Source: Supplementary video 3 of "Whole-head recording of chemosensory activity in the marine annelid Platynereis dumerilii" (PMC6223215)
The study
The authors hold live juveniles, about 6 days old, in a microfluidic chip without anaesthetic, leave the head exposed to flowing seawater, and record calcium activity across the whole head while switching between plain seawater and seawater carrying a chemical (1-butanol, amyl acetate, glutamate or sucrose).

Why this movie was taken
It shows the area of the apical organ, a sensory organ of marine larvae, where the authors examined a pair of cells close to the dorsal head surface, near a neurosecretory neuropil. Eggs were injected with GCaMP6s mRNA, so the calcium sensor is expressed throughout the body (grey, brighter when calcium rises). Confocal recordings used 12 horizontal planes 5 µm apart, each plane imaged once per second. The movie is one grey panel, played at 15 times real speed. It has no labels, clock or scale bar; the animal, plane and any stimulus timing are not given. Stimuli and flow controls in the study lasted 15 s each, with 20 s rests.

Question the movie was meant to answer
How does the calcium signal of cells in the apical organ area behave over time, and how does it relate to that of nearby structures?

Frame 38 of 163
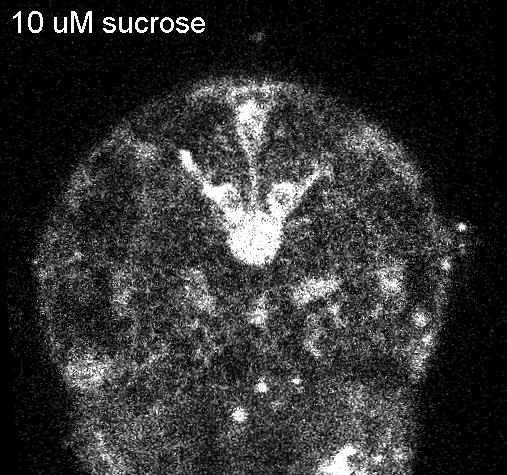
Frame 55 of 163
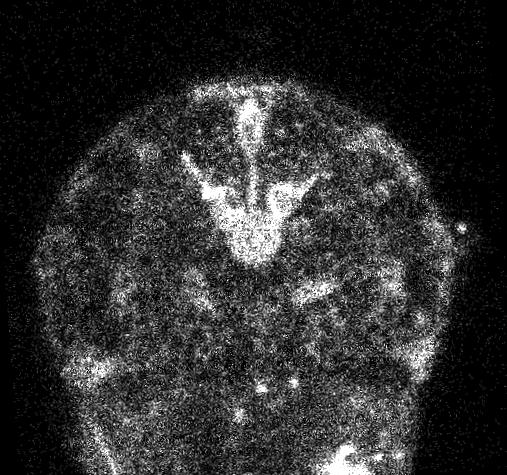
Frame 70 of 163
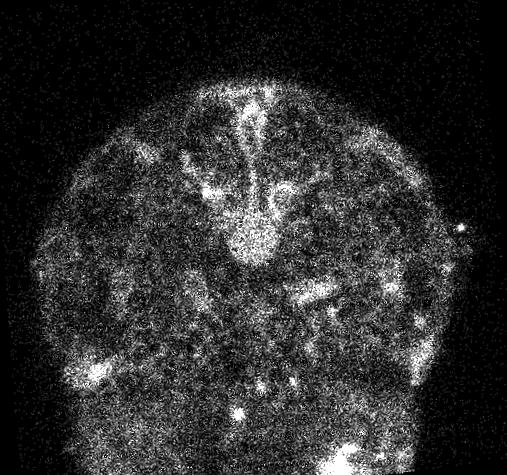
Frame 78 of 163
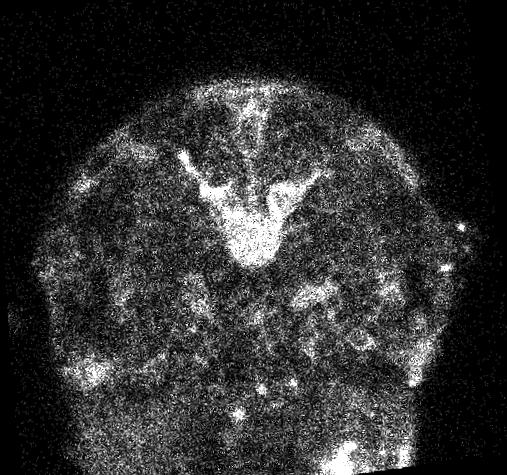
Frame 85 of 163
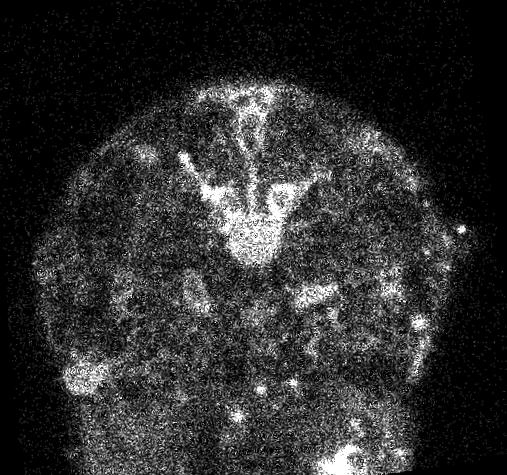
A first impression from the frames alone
Recurrent joint calcium bouts with a period close to the flow-switching cycle, not to sucrose. Seen: major joint bouts start near frames 37, 75, 111 and 144, 33-38 frames apart, and two of them begin with no sucrose label. The two labels begin 70 frames apart (32 and 102). Inference: at about 1 s per frame, a 15 s flow plus 20 s rest gives a 35 s cycle. If unlabelled controls filled the other cycles, switches would fall near 32, 67, 102 and 137, and each bout would follow by about 5-9 s. Two readings compete: a slow intrinsic neurosecretory oscillator, or a delayed mechanical or flow-evoked response. Either would be notable, because the pair would be a pacemaker or a flow sensor and not a sucrose sensor.

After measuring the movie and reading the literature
Apical cell calcium rhythm near flow period: already reported
In one baby marine worm, two head cells and the fibre mass they join brighten together in four large bouts 35-39 seconds apart, close to the 35-second flow-switching cycle, and the authors already plot what is almost certainly this recording and discuss both explanations.

The tests that would separate a pacemaker from a flow response, recording under constant flow or with another switching period, cannot be run on this material. The cause therefore stays untested, and everything below comes from one animal unless the authors' counts are given.

What is seen: two flask-shaped cells beside the midline, and the round fibre mass they run into, brighten together in four large bouts. Half-rise times are near frames 38, 77, 113 and 148, with intervals of 38.7, 36.3 and 35.0 frames. Sucrose is labelled only at 32-47 and 102-117, so 2 of 4 bouts start without it. The cells correlate at 0.95 with each other and about 0.9 with the neuropil, and the shared signal is almost entirely confined to this V-shaped structure. Drift of about 2 px cannot produce it. Saturation makes amplitudes minimum values.

The interpretation is weaker. Large bouts follow 4 of 4 switches by 6-11 frames, two of the switches being inferred from the published protocol. But counting all bouts gives seven per cell: three small ones come early at irregular spacing, and phase concentration falls from 0.93 to 0.54 (left) and 0.72 (right). A free oscillator with a period of 33-37 frames matches the higher value in 37-83% of simulations, and the rhythm itself is not secure against smooth noise (p = 0.19).

The source paper settles novelty. Section 2.6 reports slow fluctuations in 13 of 35 animals, a typical 35 s period in five named animals, synchrony with the neuropil, variable phases, and the entrainment question with the same missing tests. The Discussion does not favour entrainment. Figure 5a plots animal #40, whose trace matches mine, and Figure S5F shows the same head and bead. Figure 4 spreads 206 chemical and 181 control responses broadly over the cycle. One result speaks against ruling out chemical sensing in general: Figure 3a marks glutamate over flow control at p = 0.023, though sucrose is at 0.25.

My judgement for this animal: intrinsic fluctuation about 50%, flow entrainment or delayed flow response about 35%, the rest divided between chemical sensing, irregular activity and artefact. The nearest other paper opened, PMC5747525, shows drug-induced rhythms in neurosecretory interneurons of two-day larvae. The observation is real, but published with both of its readings; only per-bout numbers are left, so interest is low.

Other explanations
1. Entrainment by, or delayed response to, flow switching, about 35%. For: a large bout follows 4 of 4 switches (two labelled, two inferred), and pair signal 6-12 frames after each switch exceeds the preceding 5 frames in 3 of 4. At the fourth, frame 67, it is lower (139 against 150) because the signal first fell. R = 0.93 for the 4 large bouts. Inferred switch times match the protocol and Figure 5a for animal #40. Against: a free oscillator of period 33-37 frames scores as high in 37-83% of runs; R falls to 0.54-0.72 when all bouts count; variable phases between animals. The authors disfavour it.
2. Chemical sensing, about 7%. For: Figure 3a marks apical organ cells for glutamate over flow control at p = 0.023, although the text says there is no evidence for stimulant-specific responses; animals #86 and #97 follow chemical onsets. Against: sucrose p = 0.25 in the same panel, and 2 of 4 large bouts here follow no sucrose.
3. Irregular fluctuation that looks periodic over four bouts, about 7%. For: surrogate result p = 0.19 and irregular early bouts. Against: several animals with a similar period in the paper.
4. Motion, focus or display artefact, about 1%. Against: spatial confinement and about 2 px drift.

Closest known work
PMC6223215 (opened): same finding, almost certainly the same recording, both readings stated. Left as new: nothing of substance; only the numbers for this one record (per-bout lags, the small early bouts, the surrogate test). PMC5747525 (opened at the matching passages): rhythmic calcium activity in anterior neurosecretory interneurons of 2-day Platynereis after D-achatin; differs in stage, cells and trigger. PMC5531833 (not opened, abstract only): spontaneous coordinated ciliary arrests in larvae; different cells. PMC11412693 (not opened, abstract only): pressure responses of brain ciliary photoreceptors.

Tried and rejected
Periodicity by autocorrelation against smooth-noise surrogates: not established in one record. Phase locking: strong for 4 selected bouts, weaker for all bouts, and not separable from a free period near 35. Off-switch response: no rise 6-12 frames after any of 4 labelled or inferred switch-offs. Flow switching from bead, particle or head drift: no clear steps. A posterior midline spot leading the neuropil by 5 frames: correlation 0.38 and it also fires near frame 130 without a main bout. Other movies: cells absent.

